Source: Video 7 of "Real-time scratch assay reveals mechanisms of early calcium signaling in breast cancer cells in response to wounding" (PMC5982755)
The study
The authors scratch confluent human breast cell monolayers with a motorised, blunt glass pipette during confocal imaging, and test with drugs and altered media what controls the calcium response.

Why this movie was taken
It is a treatment condition. MCF-7 breast cancer cells (cell line taken from the text) were incubated for 10 minutes before the scratch with apyrase, an enzyme that cleaves extracellular ATP to ADP/AMP; it stayed in the medium. Left panel: Fluo-4 (green, brighter when cytosolic calcium rises). Right panel: transmitted light view of the same field, with the pipette as a dark tapered shape when in view; it is moved along the horizontal axis. 10x objective, single field, 200 frames, 2 s apart; printed clock (minutes:seconds) 00:00 to 06:38. Scale bar 200 µm.

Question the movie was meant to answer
When extracellular ATP is degraded, does calcium change after a scratch, and if so where, when and for how long?

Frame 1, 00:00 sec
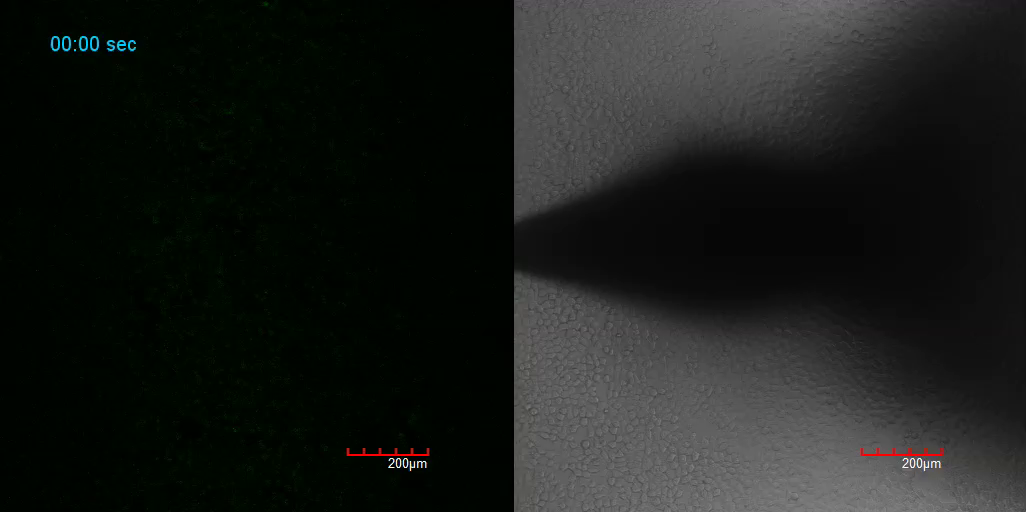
The MCF-7 cells are at rest in a confluent epithelial sheet: Fluo-4 is barely above background across the field, with only a few faintly brighter cells, as expected when pumps hold cytosolic calcium near its low resting level. Transmitted light shows tightly packed cells on both sides of the pipette and no visible gap, although its shadow hides the cells beneath, so I cannot tell whether the glass is already touching them.

In other epithelia, a scratch raises calcium by several routes. Torn cells let calcium in and spill ATP; the ATP diffuses to intact neighbours and activates P2Y receptors such as P2Y2, which act through Gq and phospholipase C to make IP3, releasing calcium from the endoplasmic reticulum. Stretch-activated channels and IP3 or calcium passing through gap junctions can also contribute.

Here apyrase, if this is indeed the apyrase movie, should degrade ATP between cells while leaving mechanical entry and junctional routes available. A response confined to the wound edge would suggest that spread needs extracellular ATP; a wide wave would point to another messenger, or to ATP outrunning the enzyme. The ADP it makes could still act on some P2Y receptors. The quiet sheet also suggests that the 10-minute incubation has not left calcium broadly raised.

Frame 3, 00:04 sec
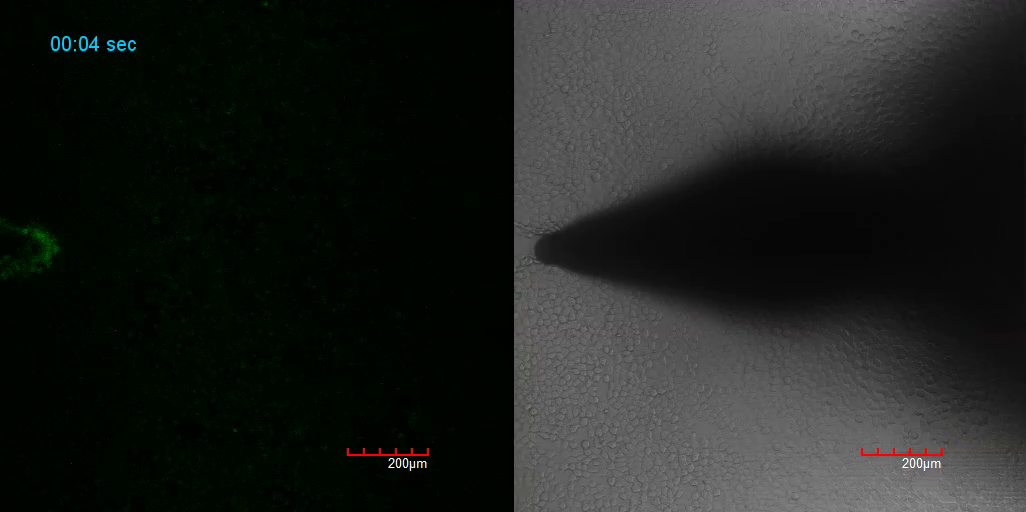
The pipette tip is now tearing into the MCF-7 sheet, and the cells it damages or deforms raise cytosolic calcium within about 2 s. Fluo-4 first rises where the tip enters the field at 00:02. By 00:04 it outlines a horseshoe, open behind the tip, around a dark track where transmitted light shows cells stripped away and ruffled, disrupted margins. The tip was therefore just outside the field at the start, and the sheet under the shaft's shadow was probably untouched.

The response covers only the first few cells beside and just ahead of the glass; the rest of the sheet stays at rest. This speed and closeness fit calcium entry through torn membranes or stretch-activated channels, perhaps with store release, none of which needs extracellular ATP. ATP spilled right at the edge could also act before apyrase destroys it. In 2–4 s, free ATP would diffuse only some tens of micrometres, so this narrow rim does not yet show that apyrase is blocking spread.

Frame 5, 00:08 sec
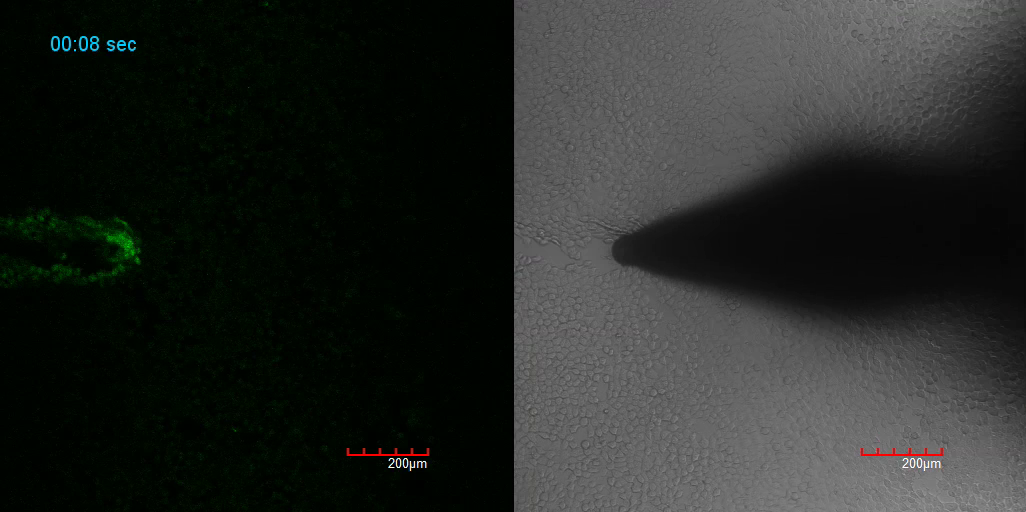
The MCF-7 sheet is responding cell by cell as the glass reaches it. The tip ploughs on about 200 µm in 4 s, and the Fluo-4 front advances by the same distance, keeping a nearly constant short lead. This fits contact or local deformation as the trigger at the tip. It does not rule out a chemical wave, because the glass moves at about 50 µm/s; in the study's untreated scratch the wave spreads sideways at only some 10–17 µm/s and does not outrun the tip either. Sideways spread is therefore the more useful test.

Behind the tip, cells peel away unevenly, leaving a ragged bare strip with one margin crumpled into strands. That sheet tension could open stretch-activated channels in cells the glass never touched.

Cells along the earlier track stay bright, though most are dimmer than those at the tip, so calcium has not yet been cleared. The rim there has also widened, by roughly one or two cells per side, perhaps through delayed stretch responses or ATP escaping apyrase close to its source. Gap junctions are a weaker candidate, since MCF-7 cells are described as gap-junction deficient (PMC5548912). Distant cells remain quiet, but at these times this still cannot separate apyrase block from a wave just starting.

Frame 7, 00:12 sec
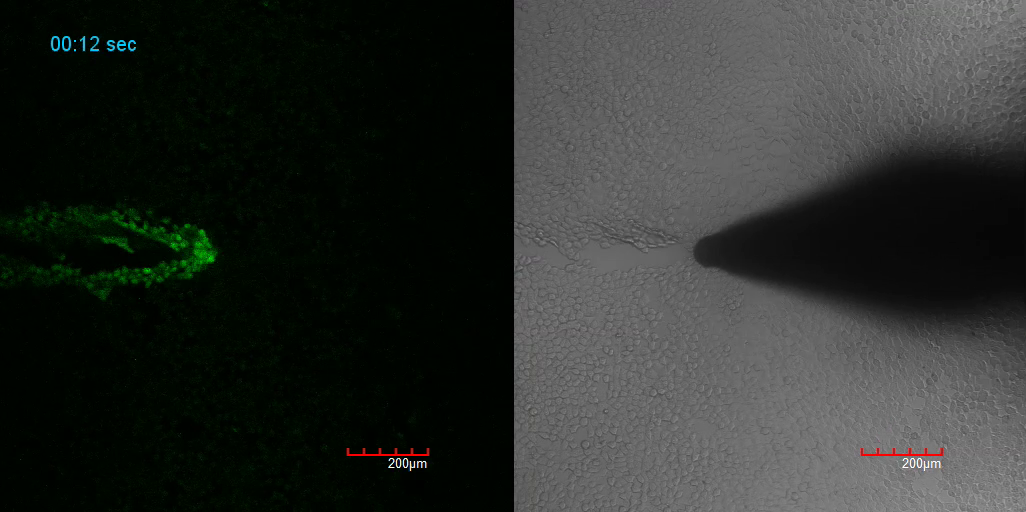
The MCF-7 sheet still answers the wound close to the glass, but neighbours beyond the contact zone are now joining. The tip tears through roughly another 200 µm with the Fluo-4 front at the same short lead. Along the stretch cut about 6 s ago, the responding band spreads outward by about 30 µm, one or two cells, on each margin, including a small cluster beyond the opposite edge. A delay of seconds suits residual tension, ATP that outlives apyrase close to torn cells, or the ADP it leaves.

Cells behind the tip keep Fluo-4 high in a band about 2–4 cells deep, with no clear recovery yet; continued entry or store release could sustain it. A strand of cells peeled from one margin and folded into the gap also fluoresces, so at least some have retained dye rather than fully lysing.

Along the oldest stretch the band is about 160 µm wide and hardly growing. In the study's untreated scratch it is already about 240–430 µm wide 8 s after the tip arrives. The shortfall begins to favour apyrase limiting ATP, although a delayed wave remains possible.

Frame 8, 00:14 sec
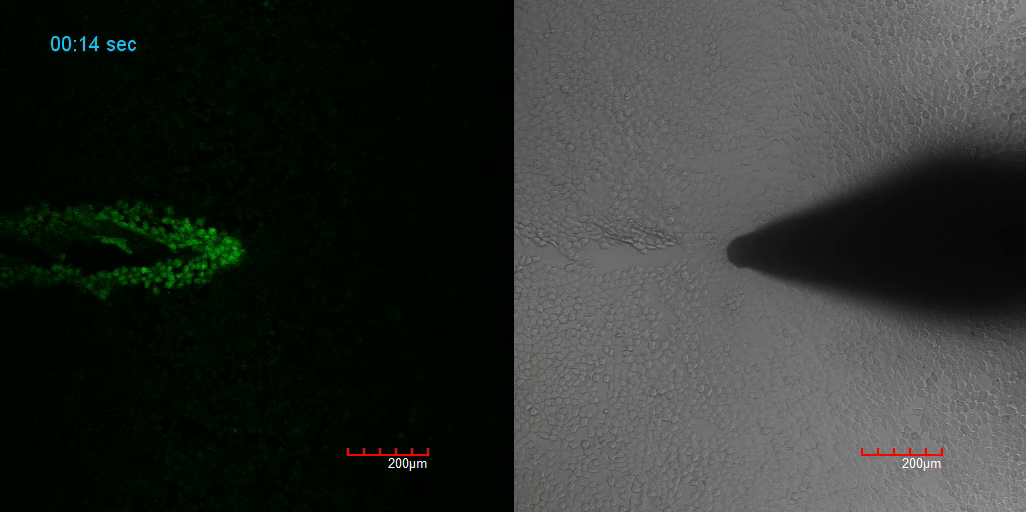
The MCF-7 sheet responds first where the glass deforms it, then in the neighbours beside the fresh track. The tip advances roughly 80 µm in 2 s and the Fluo-4 front moves by about the same or slightly less, so newly responding cells at the front lie under or just beyond the contact zone. The pipette travels shaft-first, so its shadow covers these cells, and part of the "lead" in my earlier notes may be direct contact.

Along the newest stretch, many bright, separate cells line and partly fill the track, and transmitted light shows no clear bare strip there. The tip may be dragging or compressing cells without removing them, which could raise calcium through membrane stretch or small tears. Within these 2 s the band there also widens by about 25 µm on each side, so cells one row further out join shortly after contact.

The oldest stretch looks slightly dimmer, perhaps as pumps start to clear calcium, though dye leakage or cells shifting could look similar. Its outer limit has hardly moved about 10–12 s after injury, so this sideways recruitment seems to stop within a few cells. That is consistent with apyrase removing ATP, but does not prove it.

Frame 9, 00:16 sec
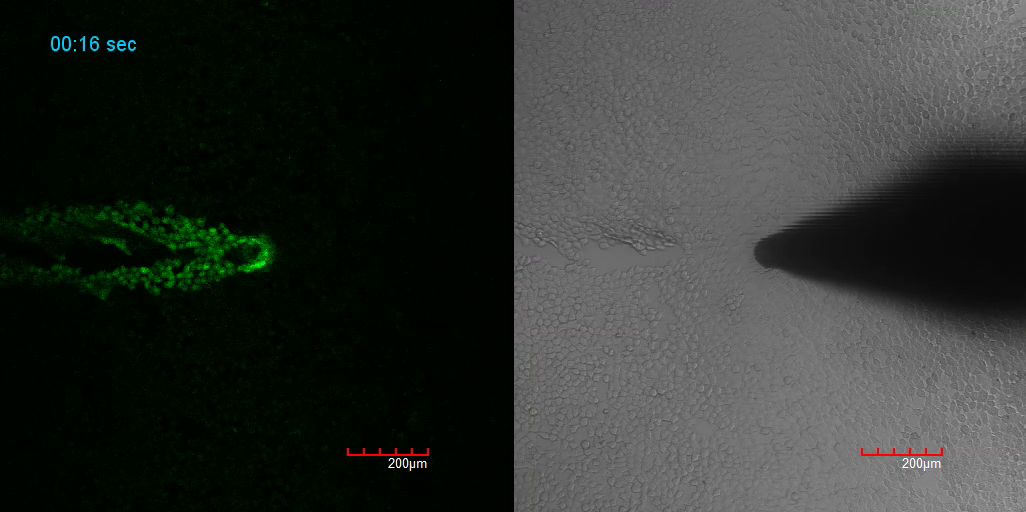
The MCF-7 cells touching the pipette now show the strongest response: Fluo-4 rises sharply in a crescent around the leading side of the blunt tip, enclosing a dark patch about as wide as the glass. Cells there have probably been pushed aside, lifted out of focus or burst and emptied of dye, while those crowded against the rim take in calcium through stretched or torn membranes. Some of the crescent's smooth look may be smearing, because the shaft's comb-like edge shows that it moved or shook during the scan.

The tip and Fluo-4 front both advance about 70 µm, so the response still keeps pace with contact. That crescent supports reading the earlier "lead" largely as the tip's own footprint.

Behind it, cells still line the track with raised calcium, and the oldest stretch dims slightly further without widening. Calcium there is probably being cleared before any wave has formed, consistent with apyrase limiting ATP, though a delayed wave is still possible.

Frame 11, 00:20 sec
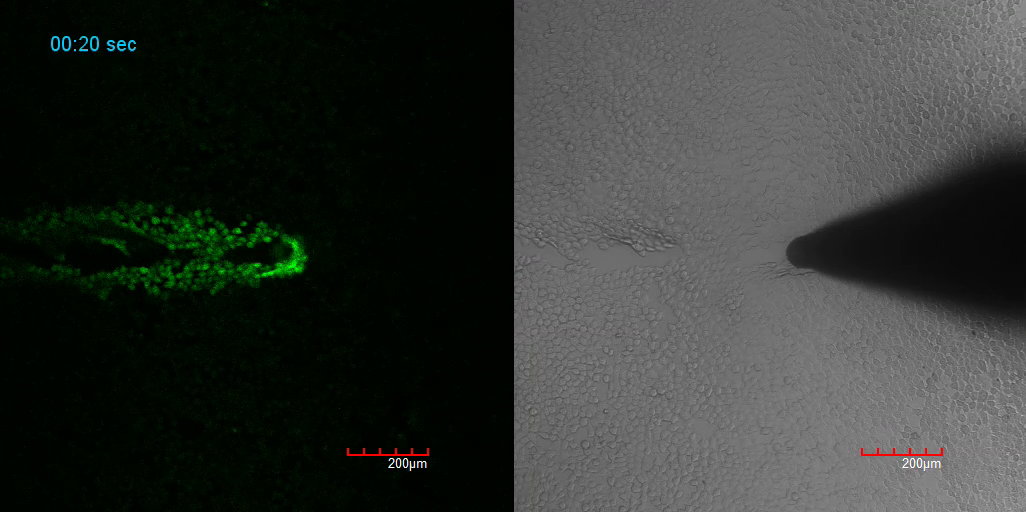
The MCF-7 sheet is tearing open again under the tip, and calcium rises at the injury and then in its nearest neighbours. A fresh Fluo-4-dark gap lengthens behind the glass, while transmitted light shows the sheet pulled into folds along one side. Fluo-4 is strongest around the leading rim and along that folded side, probably because strain and membrane tears admit calcium, though stacked cells would also look brighter. The crescent persists now that the shaft's edge is smooth, so shaking did not create it.

The tip has slowed to about 80 µm in 4 s, and the Fluo-4 front advances equally. At about 20 µm/s the glass still moves at least as fast as the wave in the study's untreated scratch, so the fixed lead fits a contact trigger without excluding a messenger.

Beside the newest track, cells light up after the tip passes, about 30 µm further out on each side in 4 s, or one or two cells. This short delay suits residual tension or briefly surviving ATP. The older band has not spread outward, about 16–18 s after injury, which remains consistent with apyrase limiting ATP.

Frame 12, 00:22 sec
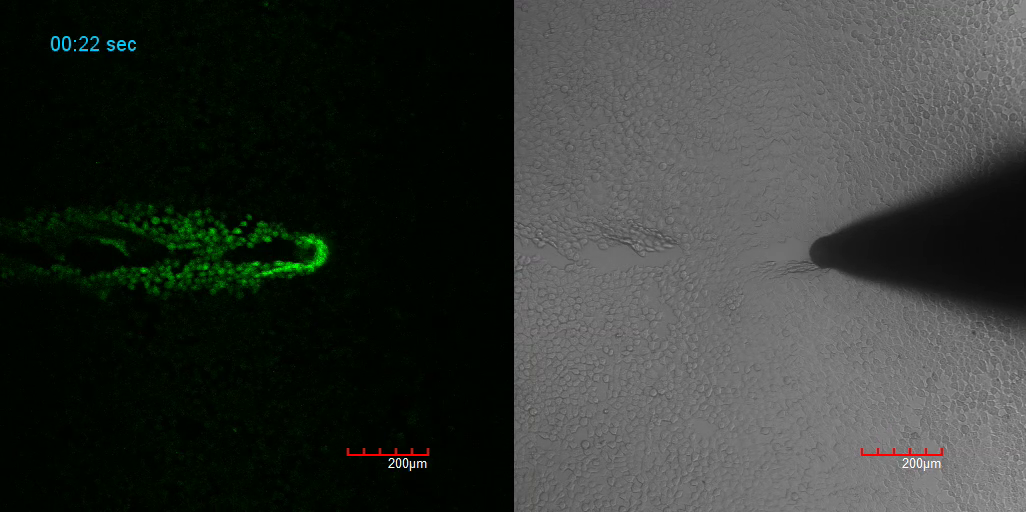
The MCF-7 cells still raise calcium in step with the glass, even as its speed changes. The tip picks up slightly, covering about 55 µm in 2 s, and the Fluo-4 crescent advances equally. This matching fits contact or local strain as the trigger at the tip, but a wave slower than the glass would give the same picture.

The two new wound margins differ. On one side, the sheet is dragged into longer folds trailing from the tip, and those cells form a continuous Fluo-4-bright strand. The opposite margin is cleaner, with a thinner, patchier response beside the smooth bare gap. ATP from torn cells should reach both margins, so the imbalance suggests that local strain or membrane damage sets response strength, although stacking adds brightness to the folds.

Along the older track, calcium remains raised but has not spread measurably outward, almost 20 s after the first injury. In the study's untreated scratch the band keeps widening over this time, so the standstill fits apyrase limiting ATP.

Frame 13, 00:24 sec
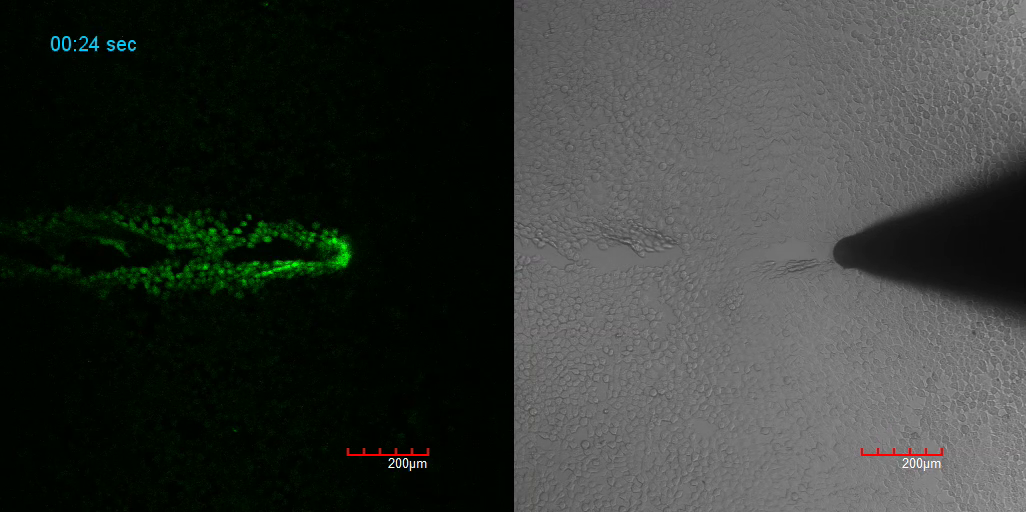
The MCF-7 cells keep raising calcium at the moving contact zone: the tip advances about 55 µm and the Fluo-4 front moves equally, so the response still shows no sign of running ahead on its own. The bright zone now fills more of the tip's footprint instead of forming a thin, hollow crescent. More cells or cell fragments are probably trapped under the glass, though a small change in tip height could do the same.

The folded margin has come free of the tip: its folds stay put while the glass moves on. Those cells remain Fluo-4 bright, so their calcium outlasts the direct pull, probably through unsealed membranes, residual tension or store release.

On the cleaner margin, separate cells continue to light up just behind the tip. Part of the imbalance I noted at 00:22 may therefore be delay rather than weaker injury. This recruitment remains within a few cells of the gap, and the older band has not widened, still consistent with apyrase limiting ATP.

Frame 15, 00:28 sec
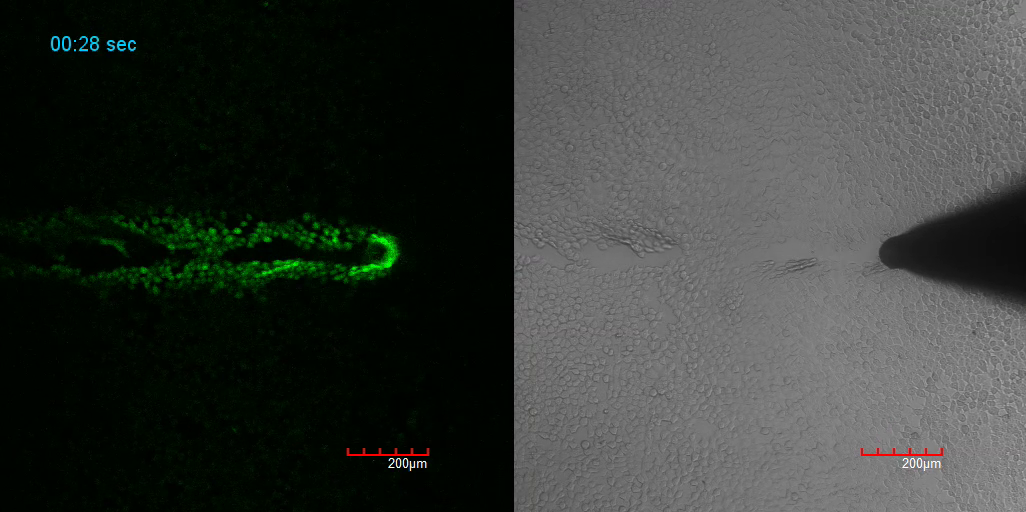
The MCF-7 sheet is yielding to the glass in bouts, and calcium rises most where it buckles. The tip and the Fluo-4 front each advance about 115–120 µm in 4 s, so the response still follows contact. After the earlier folds came free, a short, smoother stretch of margin passed. By 00:28 a second set of folds has gathered beside the tip on the same side, and Fluo-4 is strong there and around the again hollow crescent. The stretch between the two folds is weaker and more granular. This pairing suggests that local strain or membrane damage helps set the size of the calcium rise, though stacked cells would also add brightness.

On the cleaner margin, separate cells again brighten just behind the tip, a few cells deep, consistent with a short delay after injury. The first folds remain bright, while the oldest band, about 25 s after wounding, is slightly dimmer and no wider. Calcium there is probably falling without having spread, as expected if apyrase removes ATP.

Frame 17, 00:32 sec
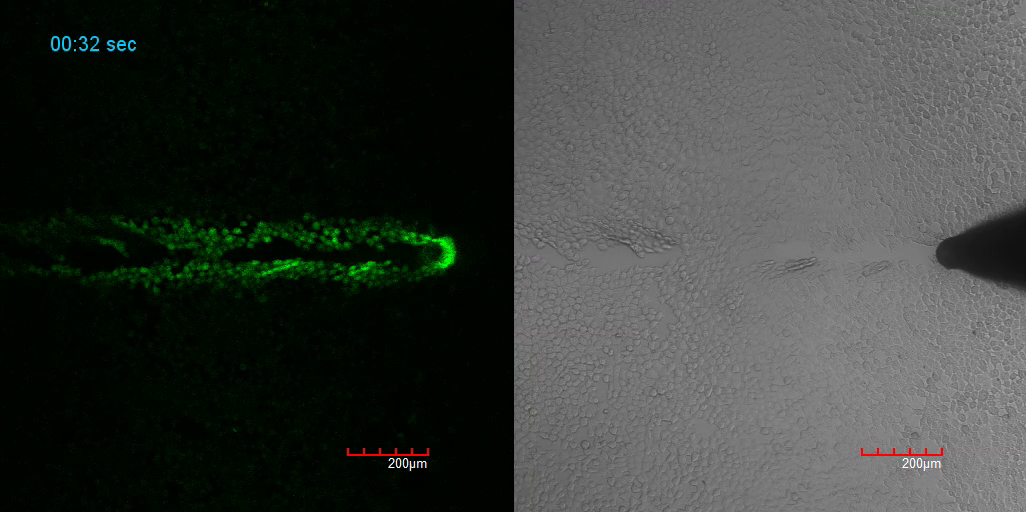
The MCF-7 sheet now catches on the opposite side of the glass, and the strongest calcium response switches with it. The second folds came free by 00:30 and stay put. By 00:32, the previously cleaner margin is being dragged into wrinkles beside the tip, and a Fluo-4-bright strand trails from the crescent there. The other margin, no longer folding, has only a thin, weak response just behind the tip. This reversal strengthens the case that local strain or membrane damage sets response size, rather than a fixed difference between the two sides; stacking may still add brightness.

The tip and Fluo-4 front each advance about 140 µm in 4 s, so calcium still does not outrun contact. The released second folds stay bright, again outlasting the pull. Cells along the oldest stretch dim slightly further without passing the response outward, nearly 30 s after injury, which remains consistent with apyrase limiting ATP.

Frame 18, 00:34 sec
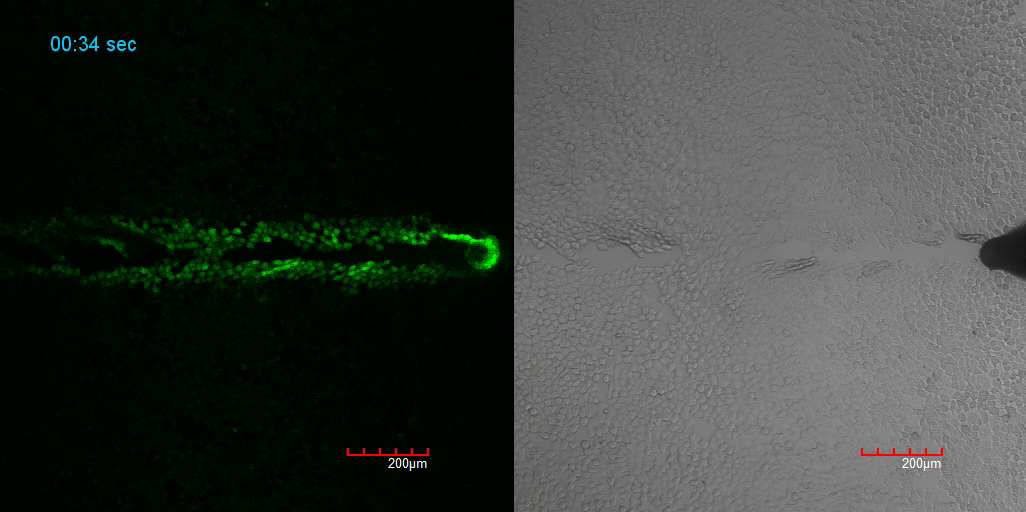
The MCF-7 sheet gives way again on the margin that caught at 00:32, and the strongest calcium response stays with the cells being pulled. The earlier wrinkles have come free and stay put, while a darker, more compact strand now trails from the tip on the same side, with a small bare notch between them. Probably the tension tore that strand from its neighbours or from the dish. It coincides with the most intense Fluo-4 streak; the opposite, unfolded margin has only weak signal beside the glass. This again links the size of the response to strain or membrane damage, with stacking as a possible contributor.

The tip speeds up, covering about 105–110 µm in 2 s, and the Fluo-4 crescent keeps pace, as a contact trigger predicts. Beside the released wrinkles, a few separate cells have newly brightened, repeating the short delay close to the gap. The rest of the sheet stays quiet and the older bands have not widened.

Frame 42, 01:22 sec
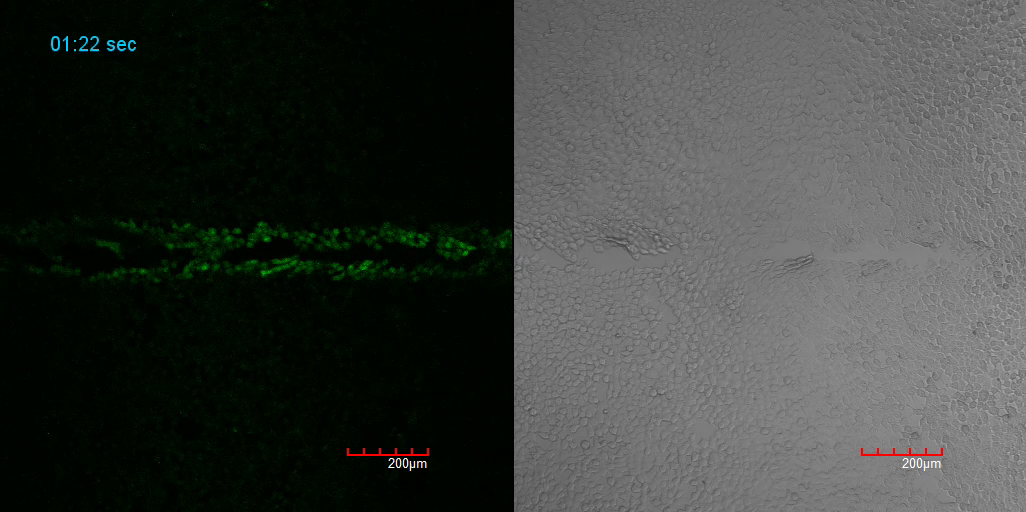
The MCF-7 sheet has moved from injury to slow recovery, and no delayed calcium wave has appeared. By 00:36 the glass has left the field, and the last pulled strand has sprung back into the track as a Fluo-4-bright clump. Cells beside the final stretch keep joining until about 00:44. After that Fluo-4 mainly fades and its band narrows from outside inward. By 01:22 the outlying responders are close to rest, while the cells lining the gap and the folds stay raised, though dimmer.

This order suggests that outer cells with intact membranes clear a brief rise through their pumps, whereas edge cells probably still admit calcium through slow-sealing tears, residual tension or store-operated channels. Resting cells keep their brightness, so bleaching explains little of the fade; dye leakage could add to it. The folds slide back by several micrometres against the direction of the scratch, so the dragged sheet is releasing stored tension.

About 80 s after the first injury, distant cells remain quiet. In the study's untreated scratch a band 480–830 µm wide responds within about a minute of the cut, so a merely delayed wave is now unlikely. That fits loss of ATP signalling, although P2Y2 block could look the same. The gap has not begun to close.

